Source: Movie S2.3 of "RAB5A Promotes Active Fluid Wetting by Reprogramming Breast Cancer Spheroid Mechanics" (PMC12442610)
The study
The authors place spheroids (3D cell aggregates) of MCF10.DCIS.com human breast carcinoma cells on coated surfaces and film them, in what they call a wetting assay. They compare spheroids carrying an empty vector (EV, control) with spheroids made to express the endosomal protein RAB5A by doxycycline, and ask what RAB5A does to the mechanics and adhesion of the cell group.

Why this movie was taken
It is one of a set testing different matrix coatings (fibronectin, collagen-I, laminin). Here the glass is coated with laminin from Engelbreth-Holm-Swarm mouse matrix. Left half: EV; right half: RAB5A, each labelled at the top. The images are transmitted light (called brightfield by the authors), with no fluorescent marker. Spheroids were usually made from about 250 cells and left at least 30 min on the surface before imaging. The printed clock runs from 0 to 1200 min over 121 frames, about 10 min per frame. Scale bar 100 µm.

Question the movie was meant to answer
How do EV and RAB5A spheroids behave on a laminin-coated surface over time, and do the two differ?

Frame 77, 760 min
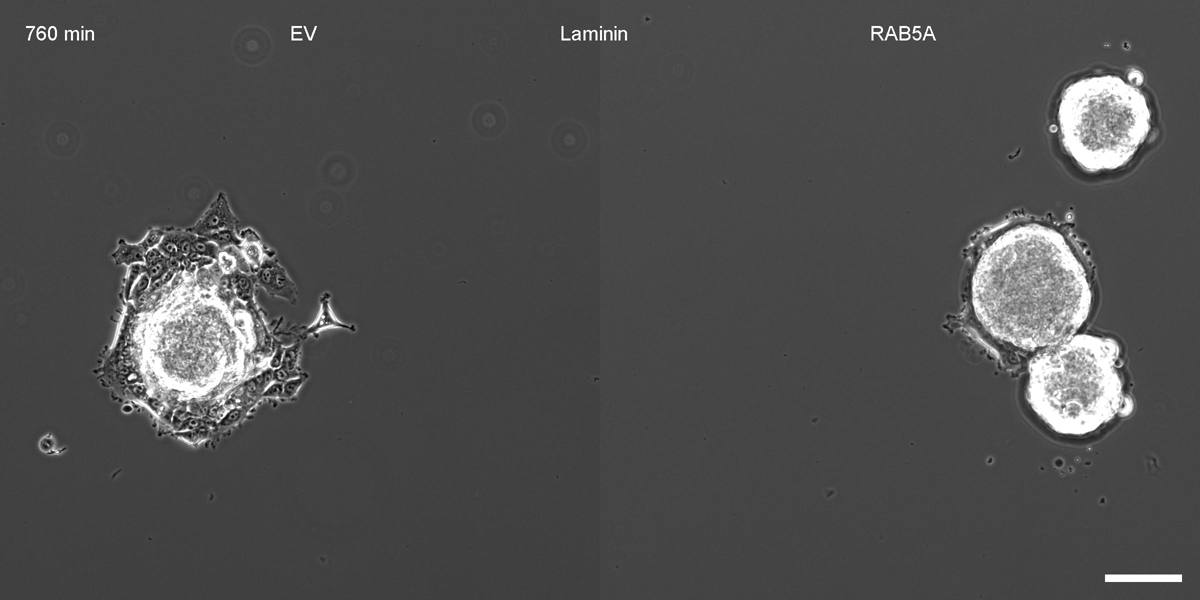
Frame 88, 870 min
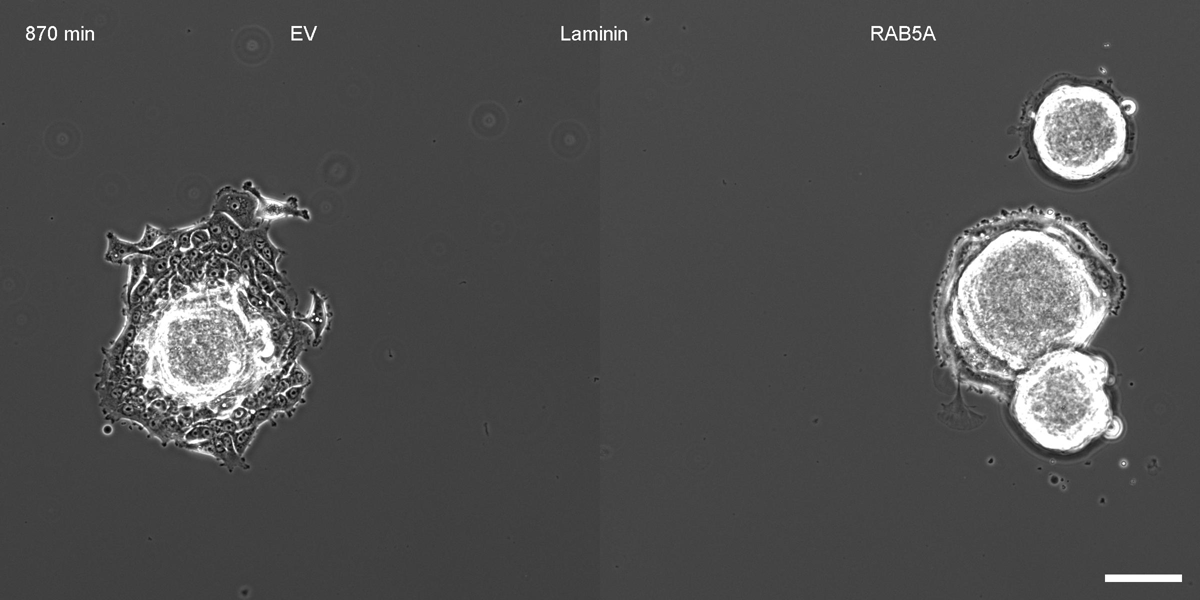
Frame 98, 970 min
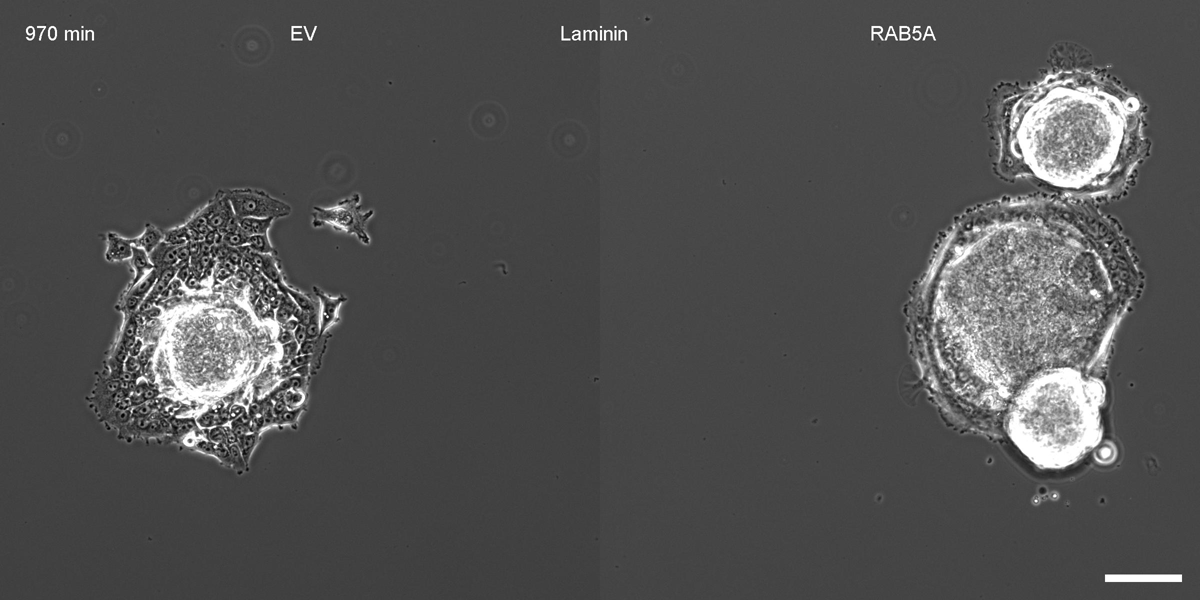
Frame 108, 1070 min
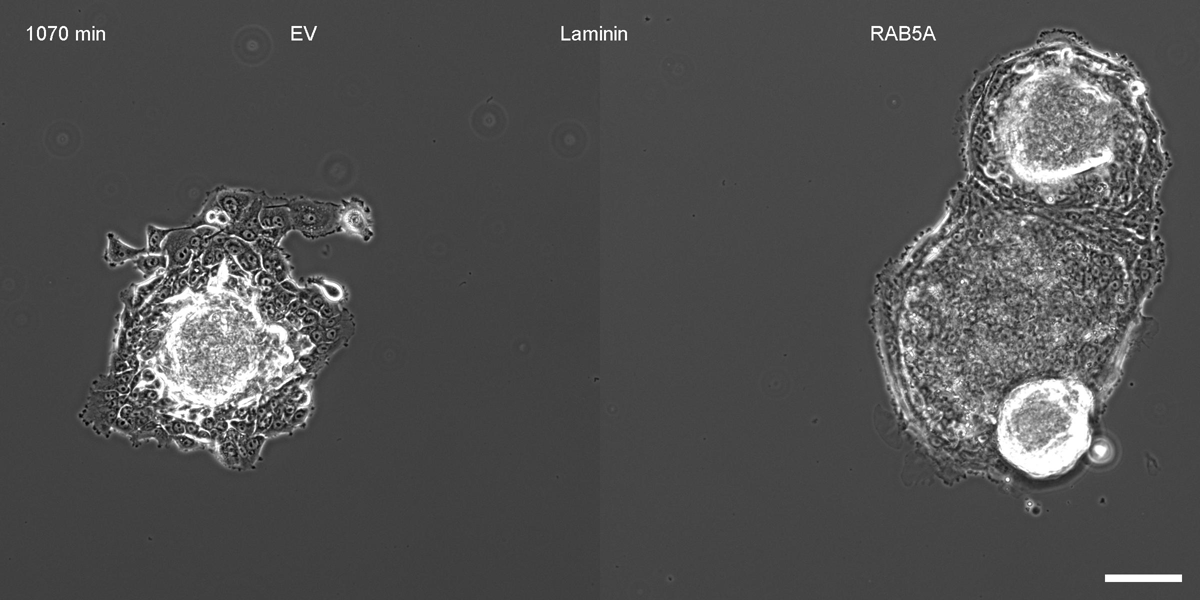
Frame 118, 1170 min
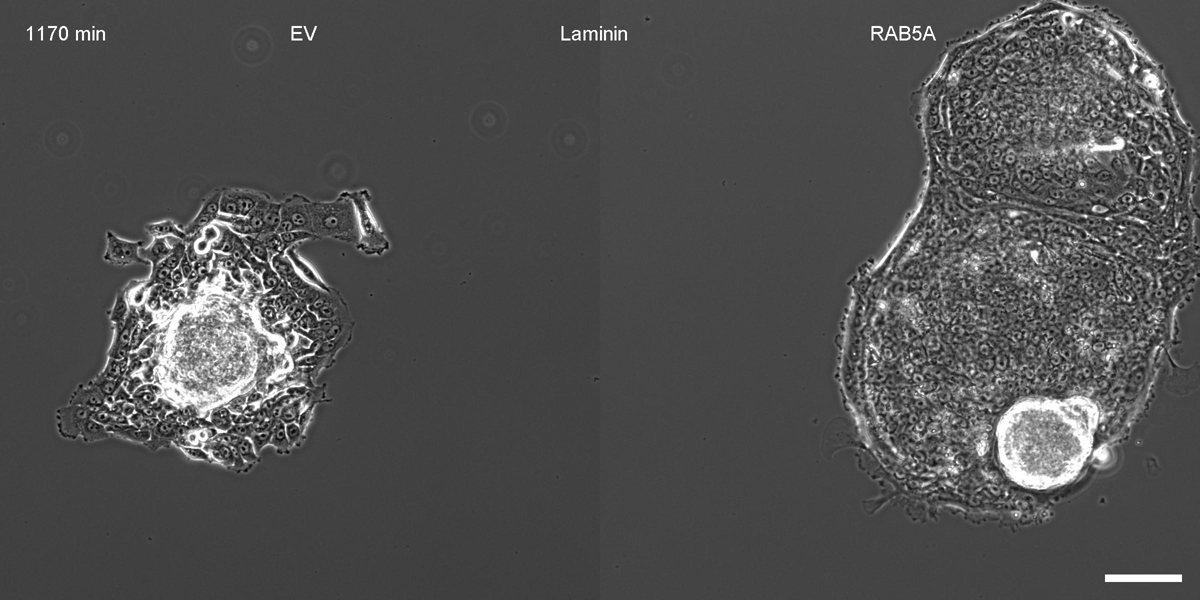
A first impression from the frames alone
RAB5A wetting looks like uniform, near-exponential dilation with no slowing over 7 h. Seen: the noted footprint widths are about 200, 250, 310, 375 and 445 µm at 760, 870, 970, 1070 and 1170 min. The edge does not slow and gains slightly in absolute speed. Relative growth is roughly constant, about 0.10-0.13 per hour in diameter. That rate predicts an edge speed of about 23-29 µm/h and about half that midway out, close to the noted interior speeds (about 10 µm/h near the middle, over 20 near the edge). Established: a front pulled only by edge cells, or a viscous drop limited by friction, would normally be expected to slow as it grows. Inference: every part of the aggregate thins and stretches together, so driving force is distributed through the base rather than confined to leaders. A 155 µm sphere conserved as a 445 µm disc would be about 12-13 µm thick, near a single layer, so this mode should soon run out. The neighbouring merged sheet and rough manual widths are caveats.

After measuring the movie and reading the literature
Late cancer-cell spreading on laminin does not slow
In one film, one RAB5A cell ball that had barely stuck to laminin for about 12 hours flattened into a sheet whose free edge did not slow for seven hours and whose middle stretched fairly evenly, but this does not show that the whole base pulls, because an edge-pulled or simply flattening fluid drop would stretch the same way.

Traction, height and adhesion on laminin could not be tested here, and no second clean laminin spheroid exists, so the cause stays open.

One ball of RAB5A cells on laminin does much of what the first reader saw. It sits round for about 12 hours, then flattens into a sheet in about seven. Of three RAB5A balls in the field, two spread and one stayed round. Segmentation reproduces the widths: 205 µm at 750 min, 267 at 870, 403 at 1080, 473 at 1170. The free left edge gains speed, from 16 to 21, 26 and 30 µm/h, while the bottom edge holds near 20. Neither slows. Thresholds and drift do not explain it. An exponential fits better than a straight line or square-root law, but over a 2.3-fold range and with a relative rate wandering from 0.16 to 0.09 per hour, so "near-exponential" is a description, not a law.

Inside the sheet, image velocimetry, checked on an artificial dilation, shows outward speed rising with distance from the centre. Stretch is fairly even through the mid-radius, up to 0.17-0.19 per hour later on, and lower at the edge, 0.10-0.14. In frames 99-111 the outer 75-100 µm moves nearly as a carried band. Motion is not confined to leaders, but dilation is not uniform to the edge.

The other coatings separate the claim's two halves. One spheroid each on fibronectin and collagen-I gives the same interior dilation and flatter outer band, so 3 of 3 share it. But both slow: diameter growth falls from 88 to 51 and from 100 to 47 µm/h. Lack of slowing is thus 1 of 3 RAB5A spheroids, the laminin one, where spreading is about half as fast and filmed only early. Fibronectin also speeds up briefly at first, so a long onset ramp could suffice. The upper laminin spheroid is too confounded to decide.

The inference that force must be spread through the base does not follow. A flat-topped drop that thins evenly has speed proportional to radius by volume conservation, and a viscous sheet with weak friction, pulled only at its rim, also stretches evenly (derivation). The paper reports in-plane traction peaking at the front on PDMS, though RAB5A profiles also show interior traction.

The paper, the nearest one I opened, notes late laminin spreading and suggests cell-made matrix or other integrins, while its 6-hour image shows unwetted balls. I saw no laminin area or velocity profile; Fig S1 was available only as a legend. I judge this a modest new case of known active wetting, most likely delayed and adhesion-limited.

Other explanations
1. Force distributed through the base as the main drive, as the reader proposed (about 20%). For: v roughly proportional to r; Fig 4e for RAB5A shows non-zero in-plane traction magnitude under the interior on PDMS. Against: v proportional to r does not identify the force source. A flat-topped drop that thins evenly must show it by volume conservation, and a viscous sheet with weak friction pulled only at its rim stretches evenly with edge speed proportional to size (my derivation, not measured). The premise that an edge-pulled sheet must slow is therefore not general. The paper says in-plane traction peaks at the front at all times studied, on PDMS.
2. Merger with the upper RAB5A spheroid adds width (minor contribution likely). For: the sheets join at about frames 98-103. Against: the left edge, away from the junction, accelerates by itself. Not excluded, since the bottom edge does not.
3. Onset ramp only, with no special law (about 45%; compatible with the best explanation). For: fibronectin also ramps. Against: the gain persists to frame 119, much longer than on fibronectin.
4. Segmentation, drift or focus artefact (under 5%): threshold and drift tests are clean.

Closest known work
Nearest paper opened: PMC12442610 (the source). Same: RAB5A cells, wetting, almost linear area growth on fibronectin, late laminin spreading noted. Left as new: the edge speed and v(r) profile of one laminin spheroid, and the contrast in slowing with the other coatings.
Not opened, openings only: PMC11908352 (IRSp53 and active wetting of MCF10.DCIS spheroids; different gene); PMC11285874 (internal flows in spreading cell aggregates on micropatterns; confined); PMC8786814 (active polar fluid model of epithelial wetting). Because these were not read, prior reports of the same flow are not excluded. Theory and aggregate-flow papers recalled from memory were searched for but not found.

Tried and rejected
Single exponential law: best of three fits at 14-19.5 h, but the relative rate varies 0.088-0.162/h, a quadratic fits better from 760 min, and the bottom edge is constant. Strictly uniform dilation: the outer band stretches less. Drift and threshold artefact: excluded. First segmentation of S2.1/S2.2 included halo and was replaced by a stricter one with the same trend; S1.1 could not be segmented. The upper laminin RAB5A spheroid was tried as a replicate: top edge 27.9, 15.1, 25.7, 11.1 µm/h (erratic, reaching the frame edge in the last window), left 26.7, 20.3, 28.6, 33.3 and right 3.5, 13.7, 23.9, 14.3. It is confounded by merger and by the frame, so it neither confirms nor refutes.

